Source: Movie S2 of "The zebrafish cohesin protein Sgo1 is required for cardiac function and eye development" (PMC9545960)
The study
The authors use CRISPR/Cas9 to make a 17 bp deletion in exon 5 of zebrafish sgo1, which encodes the cohesin-protecting protein Shugoshin 1, and compare wild-type, heterozygous and homozygous mutant larvae in several organs, including the heart.

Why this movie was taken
It is one of three heart recordings, one per genotype (+/+, +/−, −/−), at 5 days post-fertilization. It is a single-panel, greyscale, high-speed brightfield view with no fluorescent marker. Larvae were treated with PTU to prevent pigmentation, anaesthetised with MS-222, embedded in 0.3% agarose and filmed at 150 frames per second at 28°C. The movie plays in slow motion, and many frames in the file are repeats. No clock or scale bar is visible. From such recordings the authors measured heart rate and fitted ellipses to the ventricle at end-diastole and end-systole.

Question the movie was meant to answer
How does the heart beat in a larva of this genotype, in rate, rhythm and change of ventricle size, for comparison with the other genotypes?

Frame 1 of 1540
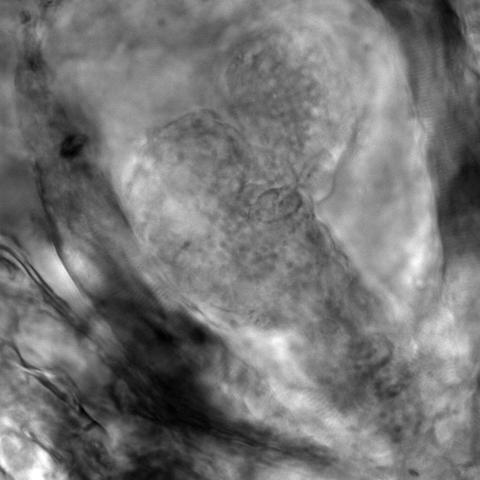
This is the two-chambered heart of a 5-day-old zebrafish larva, suspended in its fluid-filled pericardial cavity. Normally, pacemaker cells at the venous pole fire spontaneously and the impulse crosses the thin-walled atrium. It slows at the atrioventricular canal, giving the ventricle time to fill, and then spreads through the ventricular muscle, which ejects blood toward the bulbus arteriosus. Valve leaflets in the canal limit backflow.

I read the large chamber, which extends toward the probable venous inflow, as the atrium, and the rounded chamber beyond the constriction, with a broader pale rim around its granular lumen, as the ventricle. The paired rounded structures at the constriction are probably atrioventricular valve leaflets. Motion should test these assignments.

Sgo1 protects cohesin in dividing cells, and in people an SGO1 variant is linked to disturbed heart and gut rhythm. The recording therefore probes whether this larva, probably sgo1+/−, keeps a normal rate, a regular rhythm and effective ventricular emptying.

At this instant the atrium looks broad and its texture suggests plentiful blood cells, consistent with filling; the ventricle also appears to hold blood. One still frame cannot establish whether either chamber is relaxing or contracting, nor reveal rate, rhythm or any mutant effect.

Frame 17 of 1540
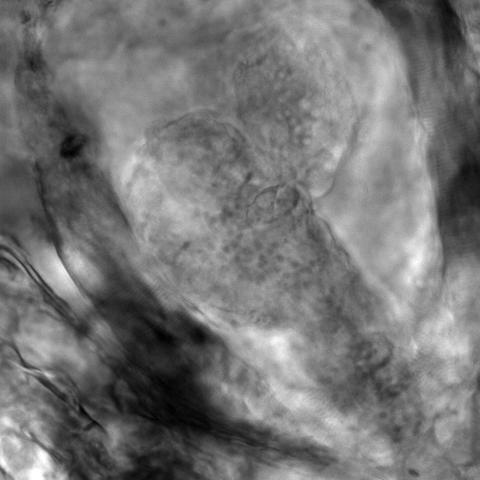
The atrium probably finishes pushing blood into the ventricle, and the ventricle then starts to contract. In the first few frames the ventricle reaches its widest, with its wall at the apex furthest out, while blood cells next to the canal move toward it. That order fits a late atrial push. The apical wall then turns inward, and by the end of the interval it has covered about 60% of its inward stroke, so the ventricle is already well into systole. The wall on the opposite side hardly narrows the chamber; the ventricle partly shifts sideways as it shortens, and some tilt through the focal plane could add to this.

The broad body of the atrium stays packed with blood cells and changes outline very little, so its emptying has to be judged from cell movement rather than shape. The rounded valve tissue stays together on the atrial side of the canal and moves slightly toward the ventricle. No gap opens in it in this plane, but that alone does not show that the valve is closed.

This interval covers less than a quarter of a second even without repeated frames, so rate, rhythm and emptying remain unknown.

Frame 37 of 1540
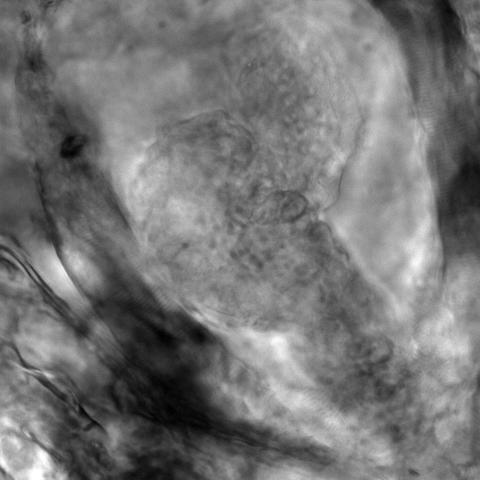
The ventricle completes its contraction and has only just begun to relax. Its apical wall keeps moving inward through most of the interval, reaches its innermost point shortly before the end, and then turns back only slightly. The wall beside the open pericardial space moves outward at the same time, so part of the motion is a sideways shift of the whole ventricle rather than shortening. The outward step of that one wall is therefore not filling.

The canal and its valve tissue swing toward the atrium, and the upper atrial lobe moves toward the ventricle into the space the shrinking chamber leaves. Most of the lobe's movement is displacement; it widens only a little.

Blood in the atrium streams away from the canal toward the venous end during the contraction, then begins to turn back. Leakage through an incompletely closed valve would produce this, but so could atrial recoil setting the blood swirling. The valve tissue keeps its oval outline, so closure cannot be confirmed. Less than a full beat has been shown, so rhythm cannot be judged.

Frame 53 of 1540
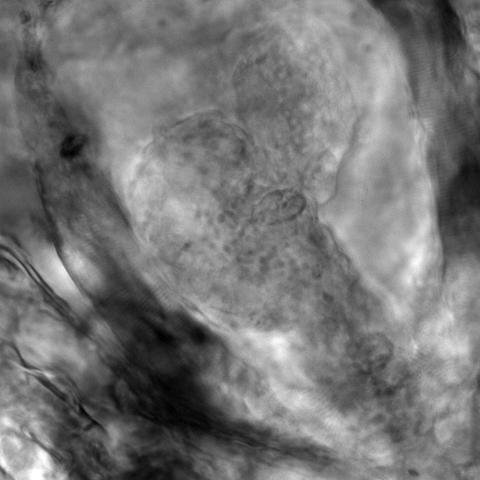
The ventricle is relaxing. Its apical wall, innermost just before this interval, moves steadily outward and by the end has recovered most of the distance to its resting position. The opposite wall moves back inward, so the ventricle also swings back to where it lay before the contraction. This is the main outward recoil of the beat, slower than the contraction's fastest part, and it fits cardiomyocytes letting go rather than a continued squeeze.

The valve tissue at first continues a little toward the atrium, then starts back, and stays oval with no visible gap. The oval outline persists through contraction and relaxation, so it does not report whether the valve is open or shut.

Blood in the atrium sloshes. It first swings back toward the upper atrial lobe, then turns and runs toward the venous end again as the ventricle recoils. The atrial outline changes little, so the cells are moving within a nearly constant space. Venous inflow, atrial recoil and leftover momentum could all contribute; blood actually crossing the canal into the relaxing ventricle cannot be followed here.

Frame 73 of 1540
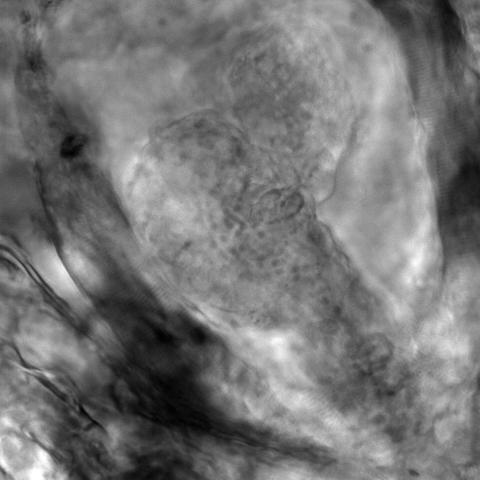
The ventricle is in diastole and filling slowly, not squeezing. Its apical wall creeps outward by a small remaining amount and then almost stops, as expected of a relaxed chamber waiting for the next atrial push. The broad pale tissue between the ventricular blood and the canal becomes finely streaked; these are probably trabeculae and canal lining, and they may simply be coming into focus as the ventricle settles.

The valve tissue drifts slightly back toward the ventricle without separating, and a thin pale fold beside it on the atrial side becomes distinct, probably another part of the valve or canal lining.

The upper atrial lobe drifts away from the ventricle as the ventricle widens. Both sides of the lobe shift in the same direction, so the slowly filling ventricle is probably displacing it. Blood cells in the atrium, which had been running toward the venous end, slow almost to a halt. A full cycle is nearly complete, but with only one beat shown rate and rhythm remain open.

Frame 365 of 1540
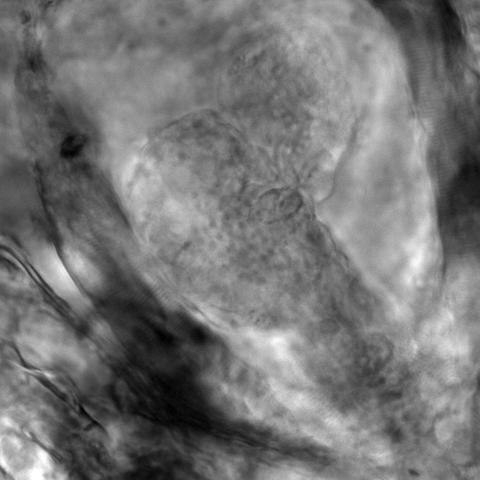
The heart keeps cycling back to nearly the same state. About four beats separate these two moments, yet the ventricle, canal and atrium regain their earlier positions, just before the quick final widening of the ventricle. This points to steady pacemaker activation and recoil.

Each beat has the same order. The ventricle, almost still, first widens in one quick step lasting about a tenth of the cycle, while blood beside the canal moves toward it and the canal shifts slightly toward the ventricle. This is probably the atrial push. The ventricle then contracts over roughly a third of the cycle, and the canal swings toward the atrium. Relaxation takes about another third, followed by a quiet pause. The broad body of the atrium changes outline very little, and no valve opening is clear, so the amount ejected remains uncertain.

The beats take 71 to 76 file frames. If each is one camera frame, a beat lasts about 0.5 s, or roughly 125 beats per minute; repeated frames would raise that rate.

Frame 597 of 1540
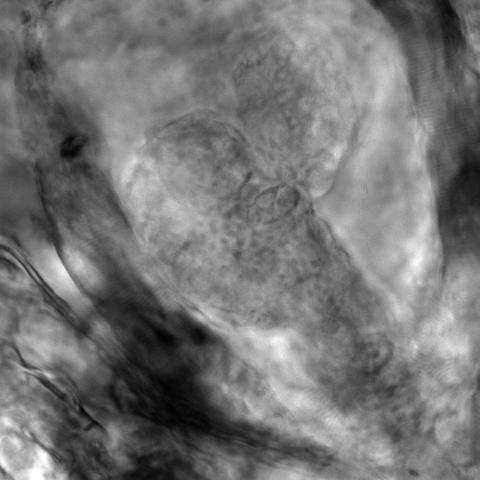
The heart is still cycling steadily, with no sign of a pause, progressive dilation or loss of motion. A little over three beats have passed, each close to 72 frames long, and the ventricle's stroke stays the same size. That fits a stable pacemaker and intact conduction.

The ventricle looks narrower than before because the heart has been caught at a different phase, early in contraction. Its lumen edge beside the atrium has drawn inward, and the canal still sits slightly toward the ventricle, where the atrial push left it. From the same posture at the start of this cycle, the canal swings toward the atrium as contraction continues, then returns more slowly. The upper atrial lobe moves toward the shrinking ventricle. Most of this is displacement of the whole lobe, with only a small widening, so it is weak evidence that the atrium is filling.

The leaflets never clearly part, so valve timing and ejection remain uncertain.

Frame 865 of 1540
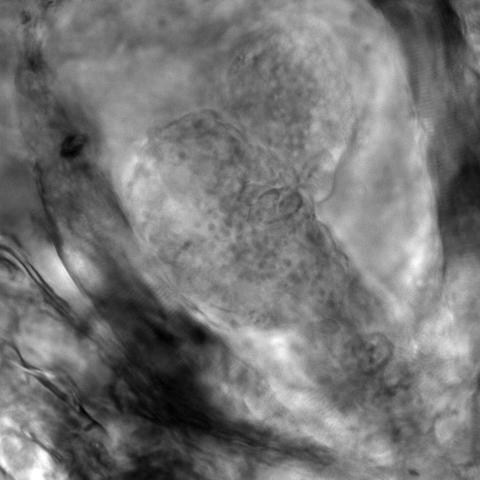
The ventricle is late in filling now, so its blood-filled core looks broader and reaches closer to the canal than at frame 597, when it was contracting. The contracting posture recurs near frame 811, three beats later. Beats here run slightly shorter, about 69 to 72 frames, a small variation with no skipped or early beat and no drift in stroke size. That is good evidence for a regular pacemaker and reliable conduction.

Within each cycle, the ventricle widens in one quick step just before it contracts, and blood in the atrium beside the canal moves toward it. This is probably the atrium topping up the ventricle, though I cannot trace cells across the valve. The upper atrial lobe shifts away from the ventricle at this moment, but both of its sides move the same way, so the expanding ventricle is probably pushing it rather than the lobe contracting. Rounded tissue becomes distinct beside the leaflets, possibly the opposing leaflet or atrial wall.

The ventricle then contracts over about a third of the beat, the valve tissue swings toward the atrium, and relaxation and refilling take the rest. The amount ejected, and any effect of genotype, cannot be judged from this view alone.

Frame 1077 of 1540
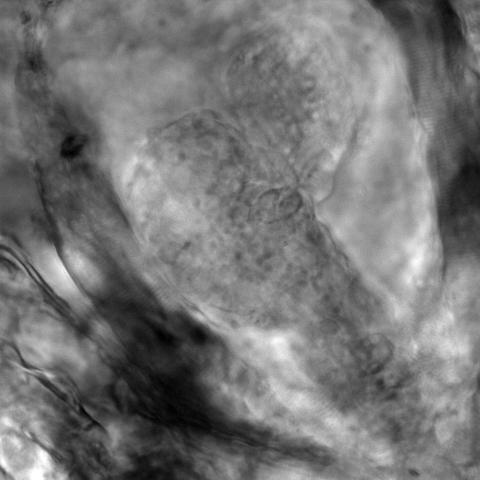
The heart is keeping a steady beat. Almost three 72-frame cycles after frame 865, the ventricle, canal and atrium have returned to nearly the same late-filling posture, as expected of a regular pacemaker and consistent conduction. I see no lasting enlargement or weakening.

In each beat the ventricle widens in a quick final step as blood beside the canal moves toward it, probably a brief atrial push, and the upper atrial lobe is displaced away. The ventricle then contracts, the leaflets swing toward the atrium, and the lobe moves back toward the shrinking chamber.

Blood in the atrium goes to and fro. It streams away from the canal while the ventricle contracts, swings back toward the upper lobe, and then runs toward the venous end again as the ventricle relaxes. At the venous pole, much of the pattern of cells survives from one beat to the next and shifts by less than about one cell. So blood moves vigorously within the atrium, but little of it seems to enter or leave through the venous end in this plane. Flow in other planes cannot be excluded.

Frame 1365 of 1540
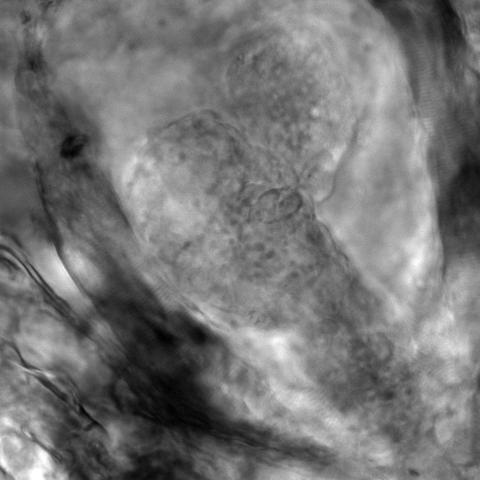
The pacemaker is still holding its rhythm: four 72-frame beats after frame 1077, the ventricle, canal and atrium are back in almost the same filling posture, with no missed beat, dilation or weakening. The blood cells have changed places in both chambers, so these are new beats rather than replayed footage.

In the latest beat, the ventricle is broadest just after its quick final widening, when the upper atrial lobe has been displaced away from it. It then contracts over about a third of the cycle, and pale tissue, probably thickened muscle and trabeculae, separates its blood from the canal. The lobe moves back toward the ventricle. Blood in the ventricle then gradually spreads toward the canal as the chamber relaxes, over about as long again, before a quiet pause.

The leaflets keep an oval outline in every one of these phases, so the oval cannot be taken as a sign of closure. Steady rhythm does not rule out reduced ejection, a leaking valve or subtle genotype effects.

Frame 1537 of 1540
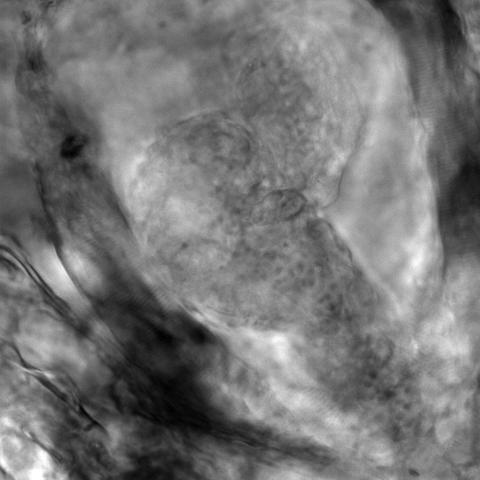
The ventricle has just contracted again as the recording ends. Its blood-filled core, broad at frame 1365, is now narrower and bordered by more pale tissue, probably muscle and trabeculae crowding inward, and the canal is swinging toward the atrium. The leaflets form the same oval as in other phases, so this frame does not show whether they are closed.

The filling posture of frame 1365 recurs two 72-frame beats later. The ventricle then widens in its quick final step, as expected of an atrial push, and contraction follows. This sequence fits conduction from atrium to ventricle after a short delay, although no electrical activity is recorded.

The pacemaker shows no skipped beat to the end, and the ventricle's stroke is as large as at the start. In people, SGO1-linked rhythm disease is recessive [PMC12611616], so steady beating would be unsurprising if this larva is heterozygous. It cannot show normality: a regular heart can still be slow or empty poorly, and blood in the atrium still moves to and fro in these last beats.

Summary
Pacemaker cells presumably drive this two-chambered heart: the impulse contracts the atrium, pauses at the canal and spreads through the ventricle, although electrical activity is not recorded. The ventricle goes through about 21 cycles of close to 72 file frames.

In each cycle the ventricle first widens in one quick step, about a tenth of the cycle, while blood beside the canal moves toward it, probably the atrial push (frames 1 to 4 and 73 to 79). The ventricle contracts over the next third (innermost near frame 31), relaxes over about another third (frame 53 is late in this), and then nearly pauses (frame 73). The canal swings toward the atrium during contraction and returns. The upper atrial lobe moves away from the filling ventricle and back toward the contracting one, mostly as a whole, so its motion is poor evidence of atrial contraction. The ventricle's stroke stays the same size to frame 1537.

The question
The movie answers this partly. Rhythm is the clearest result: no beat is skipped, early or paused. Individual beats last about 69 to 76 frames, varying by about 2% around the mean. If each file frame is one camera frame, the rate is about 125 beats per minute. Repeated frames would raise it, and the roughly 10 seconds or less recorded could miss rare arrhythmia.

The paper's +/+ and −/− recordings cycle every 38 and 41 file frames, so this heart beats nearly half as often per file frame. That is a real slowing only if all three files are stored at the same time scale, which cannot be checked here, and there is one larva per genotype. This heart also lies in a wider pericardial space than the other two, although the views differ.

The ventricle shortens modestly. Its apical wall moves clearly inward while the opposite wall moves the same way by about half as much, so part of the motion is a sideways shift. I fitted no ellipses, so ejection is unmeasured, and no sgo1 effect can be judged.

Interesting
Blood in the atrium streams away from the canal as the ventricle contracts, swings back, then runs toward the venous end again, beat after beat. I am fairly sure of this to-and-fro motion and much less sure of its cause. An incompletely closed valve would explain it, and so would atrial recoil stirring the blood. The rounded valve tissue keeps its oval outline in every phase, so it does not report opening or closure. Fast imaging of labelled endocardium and red cells across the canal, in genotyped siblings, would separate these.

At the venous pole, much of the cell pattern survives from one beat to the next and shifts by less than about one cell. Inflow therefore looks sluggish in this plane, which together with the wide pericardial space could mean weak circulation. I have low confidence, because other planes may carry the flow. Counting red cells in a trunk vessel of the same larva would test it.

The upper atrial lobe follows the ventricle's wall. The shrinking ventricle may draw the lobe toward it within the closed pericardium, or the whole heart may rotate. Light-sheet volume imaging, before and after opening the pericardium, would distinguish displacement from true atrial filling.

